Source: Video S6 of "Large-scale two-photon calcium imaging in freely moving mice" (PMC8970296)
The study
The authors built MINI2P, a head-mounted two-photon miniscope weighing under 3 g with a thin flexible cable, and tested it in several brain regions and behaviours of freely moving mice.

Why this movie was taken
It tests the miniscope in more vigorous tasks. Both mice are transgenic, expressing GCaMP6s in excitatory neurons (brighter when calcium rises; shown in grey). Part I: medial entorhinal cortex, imaged through an implanted prism, in a mouse trained to climb a 22 cm ladder tower for a reward and jump off (three trials); side-view camera on the left. Part II: visual cortex, imaged through a cranial window (15 Hz, one plane), in another mouse on a 90 cm circular arena with a shelter at its edge; a loud noise is played (three trials). Overhead view upper left, zoom below, speed colour scale 0 to 60 cm/s. In both parts calcium images are on the right: bottom with motion correction, top without (in Part II the top panel is unlabelled in the frame seen). A 5-frame running average is applied. Printed clocks are in seconds and belong to separate recordings; a "Speed x 10" label is visible in Part I.

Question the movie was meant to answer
How does the calcium image, before and after motion correction, behave while the mouse makes fast or sudden movements?

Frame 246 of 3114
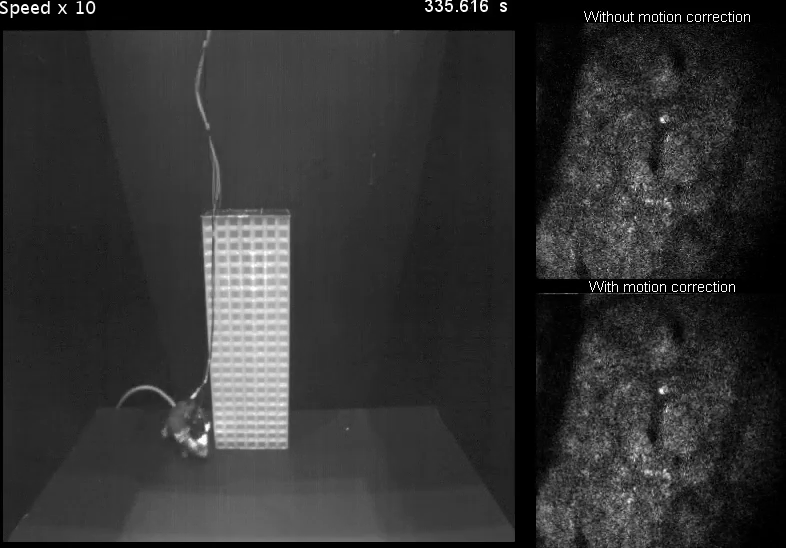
The mouse's medial entorhinal cortex is being watched through an implanted prism while the animal is free to climb. Its excitatory neurons carry GCaMP6s, which brightens when spikes let calcium into the cell. In other work, this region's neurons include grid, head-direction and border cells, so activity is normally sparse and depends on where the animal is and which way it faces. GCaMP6s signals outlast the spikes by about a second or more, and the running average blurs them further. The task also stresses the tissue mechanically: soft brain bathed in fluid can shift against the skull and prism when the head accelerates, as in jumping and landing. Registration can undo shifts within the image plane, but cannot recover cells that leave focus.

For now the mouse is on the floor at the tower's base, head low, with no climb under way. Most of the cortex is dim, with one compact bright spot beside a dark, elongated gap, probably a blood vessel's shadow, and a small cluster of brighter points nearby. These may be active neurons, but one frame cannot separate a calcium transient from steadily bright cells. The same landmarks have nearly the same layout before and after correction, so there is no obvious large tissue displacement at this moment.

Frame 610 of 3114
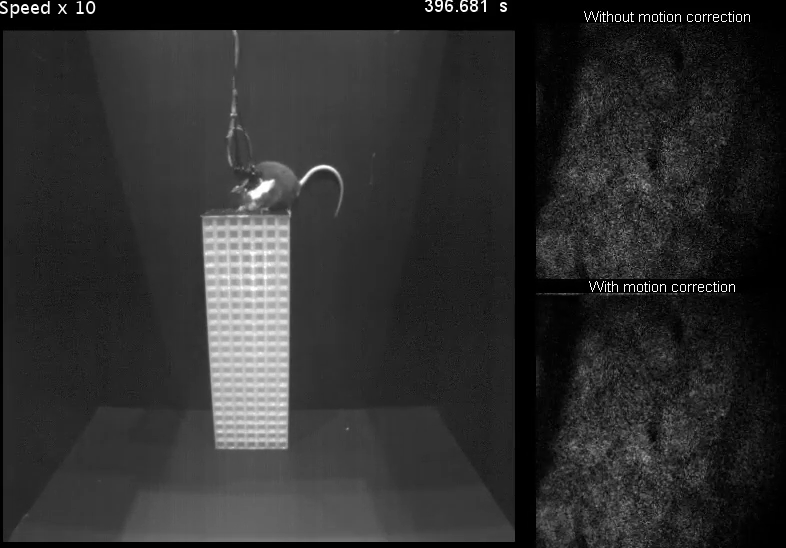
Before the first climb, the mouse's entorhinal cortex already bursts into widespread activity on the floor. As the experimenter's hand reaches to the tower top, probably to place the reward, and the animal moves away from the tower, about 80 sites light up within 4 s. Arousal, new heading or the approaching hand could each drive this. Activity thins to about 20 sites as the mouse returns to the base, so climbing begins during a decline.

The climb takes about 5 s and only about 10 sites stay lit, in turns: two cells below the vessel shadow at the start, another beside it midway, and on arrival a fourth that flares right beside the shadow's lower part. About 2 s later yet another is bright. The shadow persists, so these are calcium transients rather than steadily bright cells.

From about 361 s the mouse sits hunched in one heading, probably eating, and for more than 30 s almost no cell stands out. The surrounding texture stays sharp, so this probably reflects little firing rather than lost focus.

Relative to the corrected image, the raw tissue moves by under a tenth of a cell body during the climb and by at most about a quarter while perched, so climbing hardly displaces it.

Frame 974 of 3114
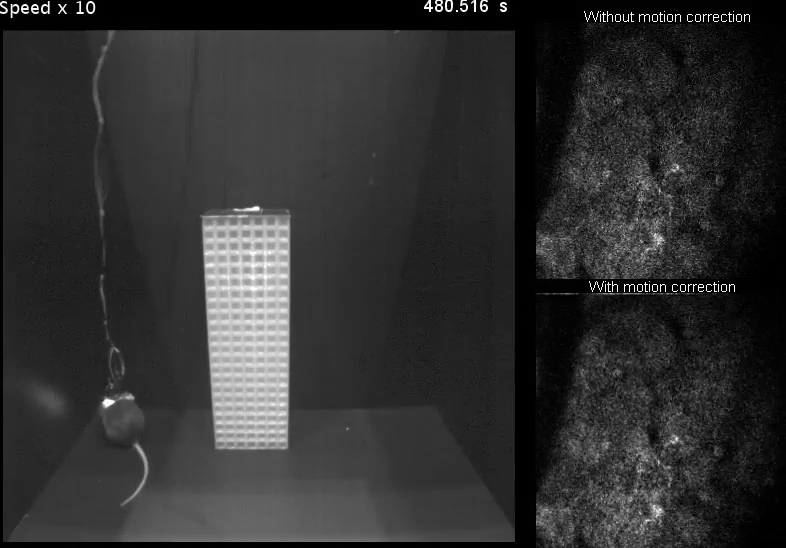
The mouse leaves its perch, and its entorhinal cortex shows two kinds of widespread activity: brief bursts while it explores the platform, then a rise at the leap itself. During quiet sitting few or no cells are lit. At about 446 s, as the animal stretches toward one edge, and again at about 457 s, as it puts its head over the opposite edge, some 70 sites light up, falling to 15 or fewer about 2 s later. These bursts come 25 and 14 s before take-off, so they cannot be a take-off command; edge, heading or alertness could explain them.

As the mouse leans head-down the count drops to about 15-30. It rises again while the animal hangs along the tower, just before it pushes off, to about 50 in flight and just after landing at about 471.5 s. Several cells appear as rings, as expected when GCaMP6s is excluded from the nucleus. By 480 s, on the floor, few remain bright.

The lean, not the leap, displaces the tissue most: raw images shift by about a third of a cell body and return within about 0.4 s of take-off. Correction removes this, and cells stay resolved. The running average spans about 0.35 s, nearly the whole flight, so brief jitter at impact could be hidden.

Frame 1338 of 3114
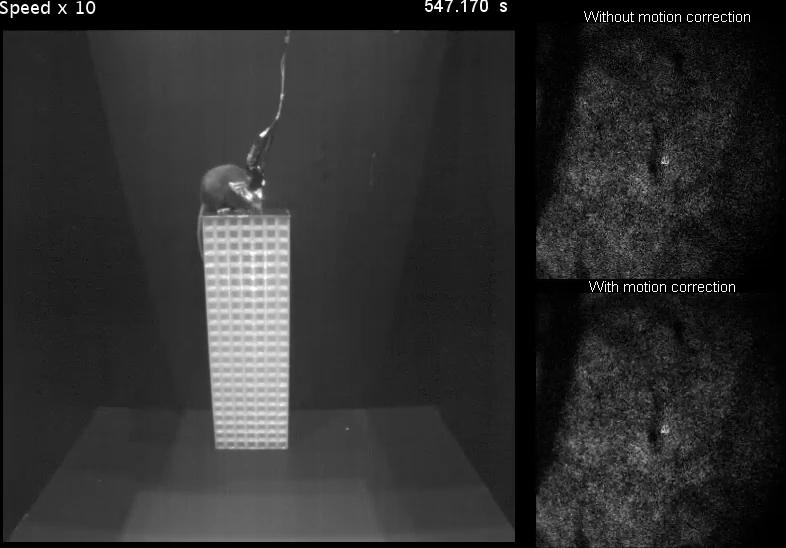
The mouse makes its second climb, and its entorhinal cortex goes from fluctuating, often widespread activity on the floor to a few cells on the tower. While it circles the base for over 30 s, the number of lit sites repeatedly swings between about 10 and 40, in different combinations, as the animal turns. At the tower's base with the mouse facing it, some 35 sites are lit, two of them most clearly. Changing heading and position would fit such turnover, but movement could contribute.

Activity falls to about 15-20 sites before the climb and to 3-8 during most of its 4 s. Near the top and on arrival a small group beside the lower part of the shadow brightens, then fades within about 2 s. The animal then sits hunched, probably eating, with few cells lit. About 22 s after arrival one cell right beside the shadow is bright; it is at the site that flared on the first arrival at the top, which would fit a place-related cell, though two visits are weak evidence.

The raw tissue moves by no more than about a tenth of a cell body while climbing, and the shadow stays put in both image versions, so neither the vertical posture nor the effort visibly displaces it.

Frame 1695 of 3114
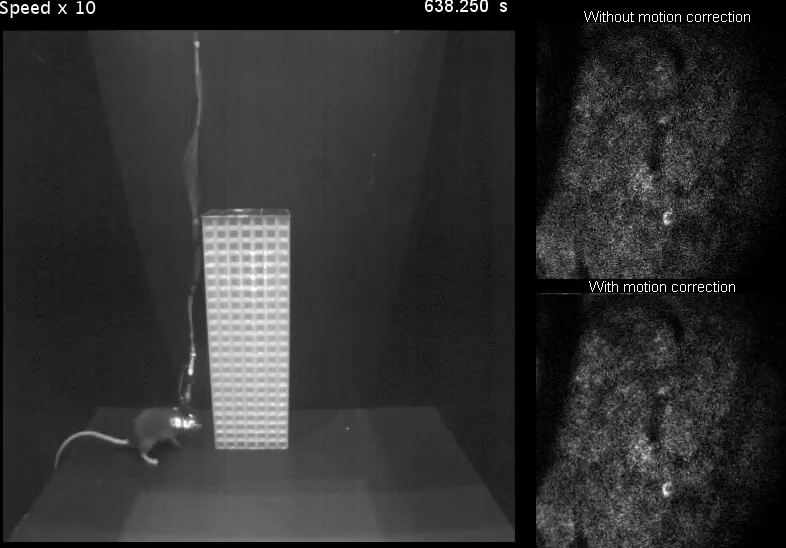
The mouse's entorhinal cortex again bursts before the jump, falls quiet in the lean and surges at take-off. While the animal eats hunched on top, almost no cell stands out. Once it turns and explores the platform edges and rears, from about 603 s, activity becomes widespread but unsteady: between 5 and 73 sites are lit at moments only 2 s apart, several as rings. Such bursts more than 25 s ahead argue against a brief take-off command; heading, nearness to an edge or alertness could explain them.

With the head held over the edge, lit sites fall from about 60 to 7 within 1.3 s. They then climb to about 60 as the mouse gathers itself and to about 85 in flight and landing, at 636.2-636.6 s. The rise starts about 0.4 s before take-off, so it probably does not come from the acceleration alone. Several sites match the first jump, which would fit coding of this place, heading or movement. By 638 s, facing the tower, the animal has one clear ring-shaped cell below the shadow and a patch beside it.

The raw tissue shifts by about a third of a cell body during the lean and is back by landing, with the corrected image steady and cells resolved.

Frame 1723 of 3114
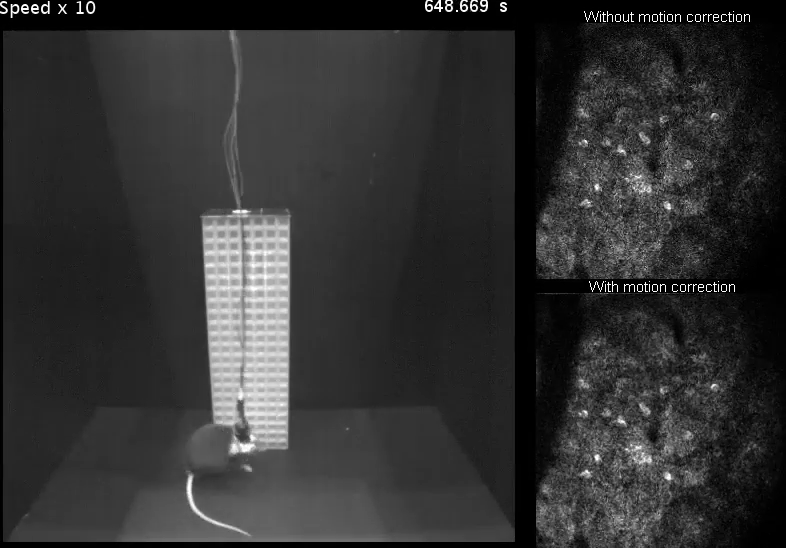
The mouse circles the tower's base while the experimenter's hand reaches to its top, probably to replace the reward, and its entorhinal cortex swings between broader and sparser activity within about 10 s. The ring-shaped cell below the vessel shadow has faded 2 s later, when the animal has rounded the tower and faces away from it; a broad, fainter glow of nearly 50 sites has already appeared. As it turns back the count dips and recovers, and when it rears against the tower fewer than 20 sites stand out. With the hand gone and the mouse beside the tower, about 45 sites light up, now as sharp, compact cells.

Several of these sites match those lit earlier on the floor, when the mouse stood elsewhere but faced roughly the same way, and some match the burst at the first visit of the hand. That would fit heading-related firing, though movement or reward expectation could contribute. Broad activity on the floor shows that neither an imminent jump nor the platform edge is necessary for it.

Cells stay resolved with raw and corrected images within about a tenth of a cell body, so turning and rearing cause no obvious focus loss at these moments.

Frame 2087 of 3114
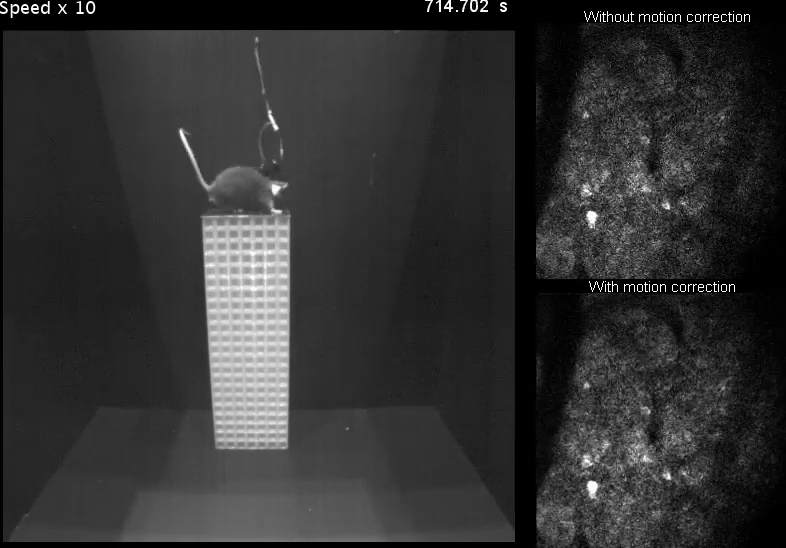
The mouse makes its third climb, and its entorhinal cortex changes from broad activity to a few neurons taking turns. Most cells lit on the floor have faded by about 655 s, while the animal still rears against the tower, so the drop precedes the climb. Partway up, a cell well to the side of the vessel shadow is bright, followed by one on the shadow's other side. About a second later a ring-shaped cell beside the shadow's lower part dominates, and on arrival another farther from the shadow stands out. Turnover this fast fits position-related firing, though posture and effort change too.

For more than 35 s the mouse sits hunched, probably eating, and almost no site is lit, as in both earlier perches. Once it has turned the opposite way and stands alert, from about 710 s, activity spreads to more than 40 sites, with one very bright. That one is at or next to the first cell lit during the climb; if it is the same cell, its return at a new height and heading argues against a simple place or direction code.

Raw tissue shifts stay within about a tenth of a cell body during the climb and focus holds; no jump is seen yet.

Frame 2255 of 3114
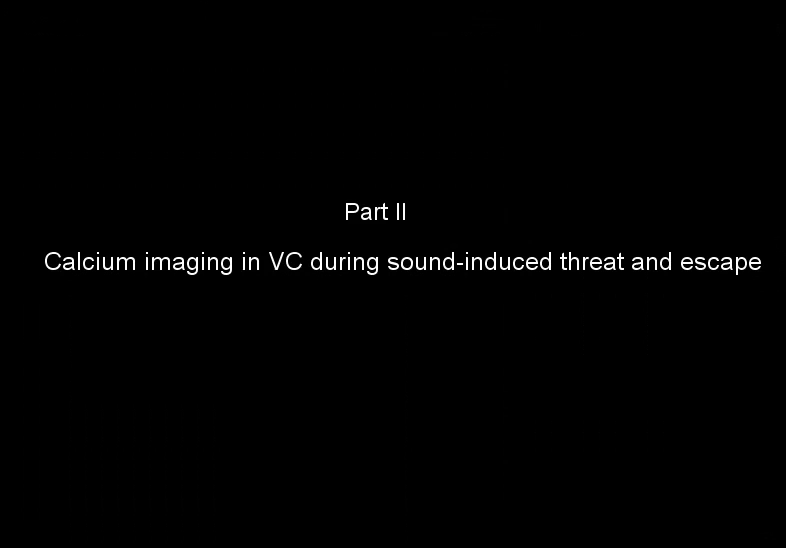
The mouse makes its third descent, and its entorhinal cortex repeats the sequence of the earlier jumps: broad activity at the edge, a fall during the head-down lean, and recovery at take-off. With the head over the edge about 40 sites are lit, rising to about 75 a second later. Over the next 2 s, as the animal stretches down the tower, they fall to about 26. A drop this fast is close to GCaMP6s decay, so firing probably fell, though the steep tilt may also move the focal plane slightly.

As the mouse leaps at 721.5 s about 40 sites are lit, and 50-60 within 1 s of reaching the floor. Six sites are bright in all three jumps, against fewer than one expected by chance, and the pattern after landing closely matches the first landing. A shared place, heading or movement could recruit the same neurons; shared posture could also bring the same cells into focus.

The lean again shifts the raw tissue by about a quarter of a cell body, in the same direction as before, and it is back within about 0.3 s of take-off. Corrected cells stay sharp, so the jump leaves no lasting displacement.

The recording now passes to visual cortex in another mouse.

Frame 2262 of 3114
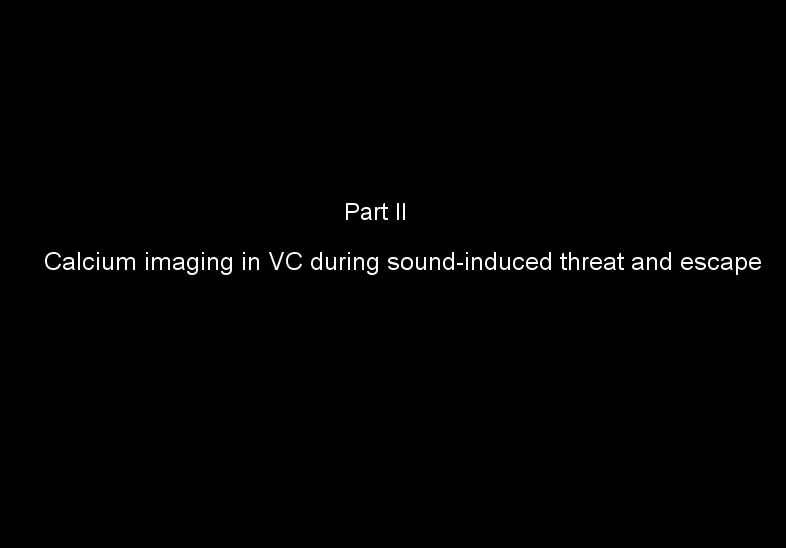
No tissue or animal is visible in this interval, only the title card for the second part, so it adds no evidence about either cortex.

The coming test differs in what drives the animal: a sudden loud noise rather than a trained climb. In other work, such sounds trigger escape to shelter through midbrain circuits, including the inferior colliculus and periaqueductal gray, so visual cortex is not expected to command the run. Its excitatory neurons could still change their firing, because running, arousal, sound itself and the image sweeping across the retina all modulate mouse visual cortex. A GCaMP6s rise after the noise would therefore have several possible causes, and its timing relative to running speed would only partly separate them. Sudden acceleration could also shift the brain beneath the cranial window, so a brightness change will count as neural only if cells stay in focus.

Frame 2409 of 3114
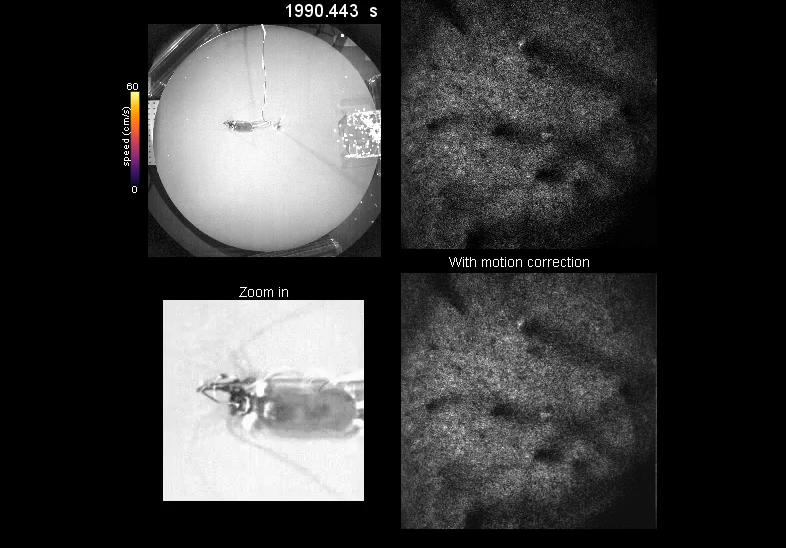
The second mouse's visual cortex is seen in what is probably its baseline state, with the animal out in the open arena, well away from the shelter and apparently facing away from it. No running path has been drawn yet, and one moment cannot show whether the noise has begun.

The cortex shows a faint, fairly even GCaMP6s glow across the tissue, probably from many dim cell bodies and processes. Only two small points stand out, each beside a dark gap; these gaps are probably shadows of surface or penetrating blood vessels. Whether the points are firing neurons or steadily bright cells is unresolved until they change.

The vessel shadows have almost the same layout before and after correction, so the brain is not visibly displaced beneath the window at this moment. They now serve as landmarks: if they stay sharp during escape, a brightness change in cells can more safely be read as calcium.

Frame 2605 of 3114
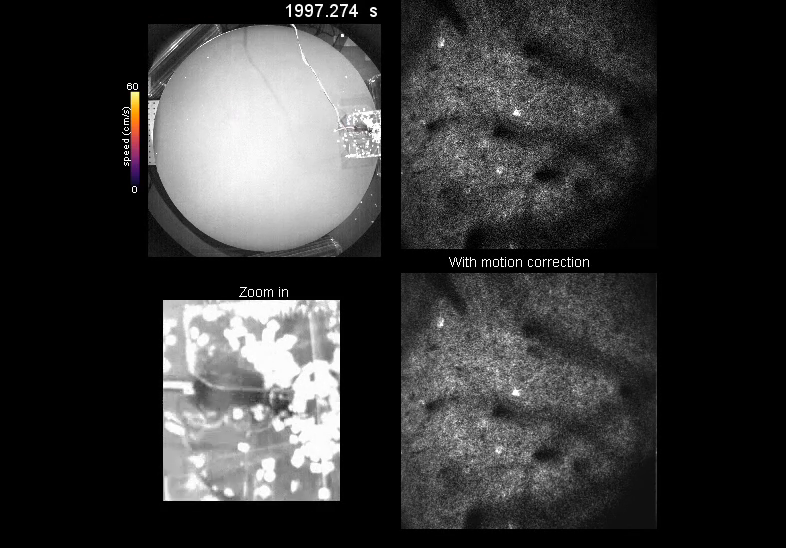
The second mouse turns and escapes to its shelter around the time of the first noise, and visual cortex brightens broadly with the turn. The head has already swung through about a right angle before the "Sound" label appears, so either the label lags the noise or the turn began on its own. By 1995.0 s the animal faces the shelter, and it runs straight there at about 50 cm/s, is at its edge by 1996.2 s and inside by about 1996.7 s. So direct a path suggests a remembered or seen refuge; in other work mice use a memory of shelter location (PMC5434248).

Lit sites rise from about 10 to 80 as the turn starts, before the label, peak near 190 as the run begins, and fall steadily while the mouse is still running. Image sweep, head rotation, arousal or sound could each drive this, but running speed alone does not fit. An edge cell is bright only before the turn; a different edge cell and one lower in the tissue light up at the run and remain bright in the shelter, as does a central cell. The two baseline points fade, so they were probably active neurons.

Raw images shift by no more than about a tenth of a cell body, so the burst is not tissue movement.

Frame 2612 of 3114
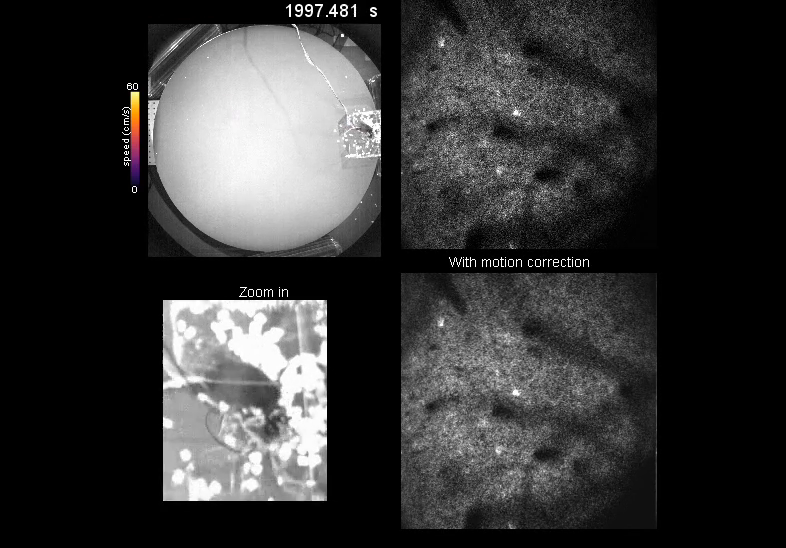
The mouse has reached refuge and stopped running, and over these 0.2 s it shifts posture inside the shelter. Its body, first stretched along the entry direction, now lies at an angle, probably the start of a turn. In other work, mice often turn to face the opening after fleeing and then stay still, but neither is shown yet.

Visual cortex shows no clear change to match. The central cell and the edge cell that lit up during the run both stay bright, and the broad burst of the escape has largely subsided. This does not prove steady firing: GCaMP6s decays over a longer time than this interval, and the running average spans about a third of a second, so the two images probably share data.

The vessel shadows and bright cells remain in place and in focus with or without correction, so this turning movement does not noticeably displace the brain beneath the window.

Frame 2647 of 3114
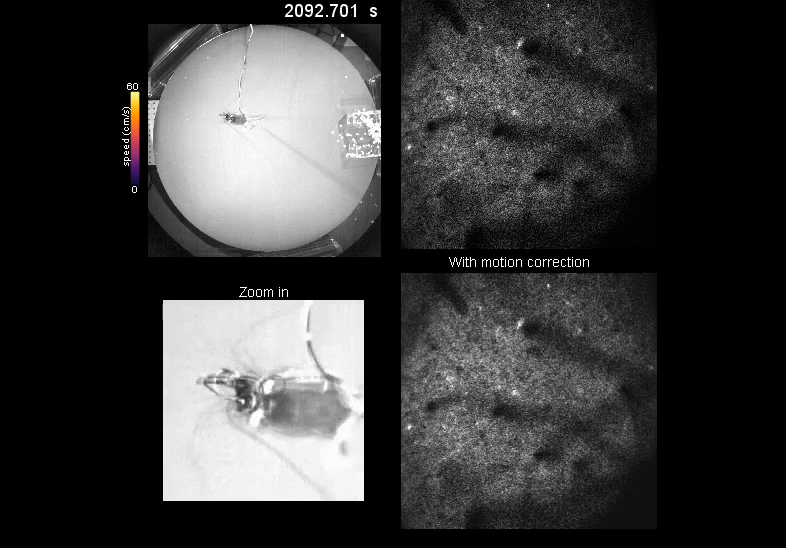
The mouse has left its refuge and is back in the open, so the defensive state set off by the first noise has relaxed enough for it to venture out within the 95 s between these recorded moments. It is more than halfway across the arena and faces away from the shelter, its body stretched out. No running path is drawn, so this is probably the baseline before the second noise, and an escape would again require a turn.

Visual cortex has changed which neurons are active. The central cell, bright in the shelter, is now weak, and the edge cell lit by the run has faded. The site beside the end of the long vessel shadow is bright again, as it was at the first baseline, when the animal stood in a similar place and heading, and not during the run or in the shelter. Such a return would fit a response to this view, though slower running or lower arousal could contribute.

The vessel shadows keep the same layout before and after correction, so the same tissue remains in focus after the first sprint, and the turnover is probably neural.

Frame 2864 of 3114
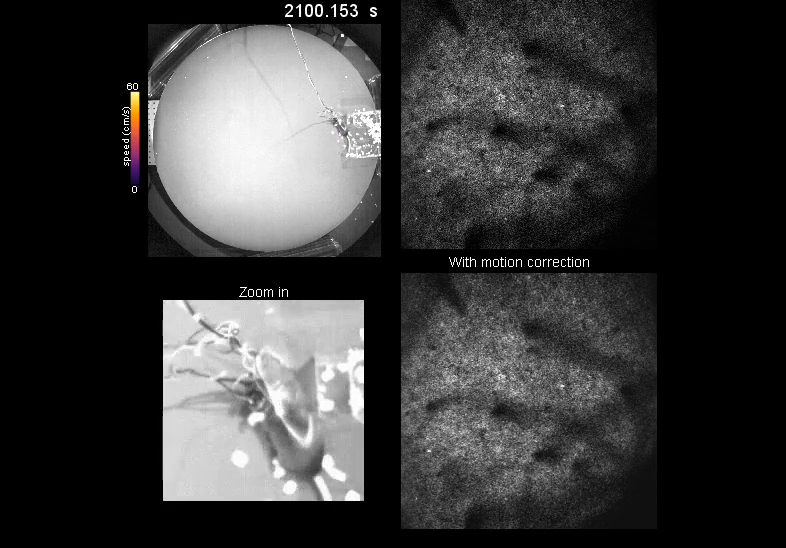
The second noise is again followed by escape, and visual cortex gives a brief burst around the turn that is over before the run ends. The mouse is already bending round about 0.4-0.6 s before the "Sound" label, so part of this turn may be spontaneous. It then runs at about 45 cm/s, slows at the shelter's edge by 2098.1 s, and reverses there to face the arena by 2100.2 s, probably to watch for threat from cover.

The site beside the long vessel shadow dims with the turn. About 60 sites, including a central cluster, are lit at 2097.0 s, and only about 12 by 2097.9 s, while the mouse is still running. This favours head rotation, image sweep or sound over running speed; in other work head rotation alone drives mouse visual cortex (PMC12541342). The edge cell and the lower cell that lit up in the first run light up again in this one and fade at the shelter. The edge cell also flickered on about 3 s before the noise, so it is not tied to escape alone. As the animal turns to face the arena, with no label shown, about 20 sites brighten again.

Raw images shift by about a tenth of a cell body at most, so focus loss is an unlikely cause.

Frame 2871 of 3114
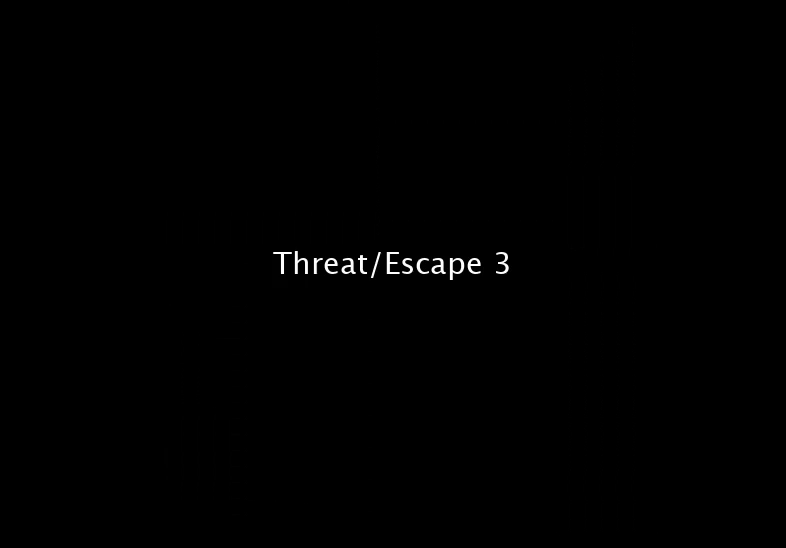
Neither the mouse nor its visual cortex is visible in this interval, only the title card for the third noise trial, so it adds no evidence about the tissue. The animal was last seen at the shelter, turned toward the arena, with the burst of activity from the second run largely gone. How long it stayed there, and how it came out again, is not shown.

The third trial can test two open points. In other work, mice often escape less vigorously when a threat is repeated without harm, so a slower or later run would suggest habituation, although two earlier trials are too few for a firm comparison. If the central cluster and the site near the tissue's edge flare again during the run, a repeatable drive such as sound, running or visual flow becomes more likely than chance activity. A different set of cells would point instead to dependence on the particular path and view.

